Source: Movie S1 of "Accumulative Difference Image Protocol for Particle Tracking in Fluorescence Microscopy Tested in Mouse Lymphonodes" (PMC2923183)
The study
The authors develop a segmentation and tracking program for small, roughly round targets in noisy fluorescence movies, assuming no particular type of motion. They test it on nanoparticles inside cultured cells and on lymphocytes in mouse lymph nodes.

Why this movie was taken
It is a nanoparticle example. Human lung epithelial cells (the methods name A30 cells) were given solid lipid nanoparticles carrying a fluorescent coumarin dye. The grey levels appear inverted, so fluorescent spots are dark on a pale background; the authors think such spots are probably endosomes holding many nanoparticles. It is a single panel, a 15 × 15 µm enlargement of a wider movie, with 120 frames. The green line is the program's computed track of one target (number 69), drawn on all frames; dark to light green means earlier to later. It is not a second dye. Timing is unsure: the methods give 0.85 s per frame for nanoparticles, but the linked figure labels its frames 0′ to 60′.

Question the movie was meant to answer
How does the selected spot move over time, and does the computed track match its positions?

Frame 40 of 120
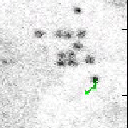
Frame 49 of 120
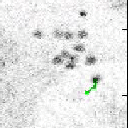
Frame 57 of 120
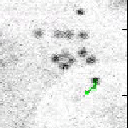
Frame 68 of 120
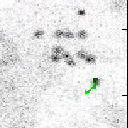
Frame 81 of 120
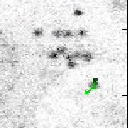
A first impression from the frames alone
A four-endosome ring turns in bursts, then opens at one link into a bent chain. Seen: the square cluster turns clockwise with its order kept, pauses, then turns again at about 54-57. Its lowest member sweeps to the left-hand side by about 59, and one gap opens while the other neighbour spacings stay near one diameter. Inference: a pull on one member of a flexible, contact-linked assembly fits better than rigid rotation or uniform flow. Collective rearrangement of endosomes is not addressed by the study, which follows single targets.

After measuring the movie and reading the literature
Four touching vesicles turn, then unhinge
In one group of dye-filled vesicles in a lung-derived cell, four touching members turned together like a small wheel, then one rolled around its neighbours and let go, leaving a bent chain in which two contacts had never opened.

What cannot be tested comes first: there are no labelled filaments, no inhibitors, no depth and no clearly independent cell. The ring opening is one event in one group of 12 spots that were only presumed to be endosomes.

The event itself is real. The parent Movie S4 holds the same frames without the overlay. Identities hold forwards and backwards, fit settings do not matter, and the authors' plotted target 11 follows my spot 6. The ring first turns almost as a solid body, with 0.15 px residual at frames 40-43, the noise level. It pauses at 49-53 and turns again to about 63. The second turn is neither rigid nor shear, and nearby vesicles stay almost still.

The description needs one correction: two links open in turn. Link 9-10 widens to 9.7 px by frame 54 and closes by 59; then 7-9 breaks, from 5.8 to 8.3 px in one frame. Vesicle 9 rejoins 10 and both go around 6, whose links to 7 and 10 stay at one diameter from frame 28 to 85 while turning 72 and 149 degrees.

Similar turning recurs in the same group. Over 449 frames, 27 of 52 contacts lasted at least 30 frames and 16 of those turned at least 60 degrees. Simulated non-adhesive discs matched in group size gave 3-12 such events in 20 runs, separated more readily (at least 10.3% against 5.6%) and rolled less relative to stretching. Contacts therefore seem to resist separation. Stronger inward pulls can match some counts, but only in groups that are too compact, and local crowding or fluid coupling was not simulated, so adhesion is favoured, not shown.

One sign I expected from adhesion failed. Vesicle 7 moved towards 9 before the break and back afterwards, but only 3 of 33 breaks look like that, and the direction after a break is at chance. The first reader's pull on one member is thus possible for this opening only, not established. In Movie S5 one pair kept contact while turning about 60 degrees, perhaps in the same cell.

The paper notes clustering and possible interactions and plots the hinge vesicle; I found no collective geometry in the text read or in Figs 1, 2, 5 and 6, nor in the supplement passages. Tethering of endosomes and lysosomes and jerky rotation of single endosomes are known. I judge this a modest new case of known vesicle contact behaviour. Next: label microtubules, block motors, and deplete HOPS in several cells.

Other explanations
1. Independent walkers with excluded volume only: about 5%. 0 of 20 simulations reach 16 hinge events (4-12) and all separate too often (lowest 10.0%).

2. Excluded volume plus crowding, local confinement or fluid coupling from unlabelled structures: about 30%. A uniform central pull fails when matched to group size (0 of 20), but only that form was simulated; strong pulls can match the counts in too-compact groups. Not excluded.

3. One rigid body: fits 40-46 only (0.15-0.33 px); rejected for 54-62 (1.97 px).

4. Uniform shear or flow: the affine fit to the six lower spots leaves 2.4 px at 54-62, and spot 8 and the upper row hardly move. Rejected at this scale.

5. Swap, drift, overlay or splice: rejected by the overlay-free parent, nearly static row, agreeing tracks and even frame differences.

6. Out-of-plane motion mimicking a gap: unlikely for 7-9, as all four stay visible, but z is unmeasured.

7. Lipid droplets or aggregates rather than endosomes: open; no organelle marker was used.

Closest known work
Nearest result: the source itself, PMC2923183 (opened): same recording and group, hinge member plotted, interactions mentioned. Left as new: the count of contact-kept turns and the order in which links open.

PMC11304332 (opened in passages): discontinuous rotation of single endosomes, ascribed to motor exchange. Same: burst-like turning. Differs: one organelle about itself, not several touching ones.

PMC12143387 (opened in passages): HOPS-dependent tethering lock holds autophagosomes and lysosomes in clusters. Same: organelles held together. Differs: fly cells, genetic loss; no hinge motion in the passages read.

PMC8186482 (opened in passages): filamentous tethers between late endocytic organelles by electron microscopy. Same: a plausible link. Differs: static images in the passages read.

PMC5460036 (opened in passages): nanoparticles cluster during vesicle transport and speed depends on cluster size. Differs: particles inside vesicles.

PMC5379943 (not opened, search abstract): PLEKHM1 promotes clustering of late endosomes/lysosomes. Differs: no contact kinematics in the abstract.

No title or abstract opening in my ten or so searches described touching vesicles refolding hinge by hinge; the search covers only open papers.

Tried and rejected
Drag-and-recoil as a general sign of adhesion: 3 of 33 breaks, post-break direction at chance; dropped. One rigid or affine model for the whole event. Exclusion-only and size-matched central-pull nulls rejected on three measures; strong pulls match some measures but not group size. First null used noisier steps and gave 4-11 hinge events. Tracker settings as the cause. Late S5 pair fit diverged and was discarded. Lower vesicle group in S4 viewed, not tracked. Co-transport of the group: correlation of touching pairs only about 0.14.

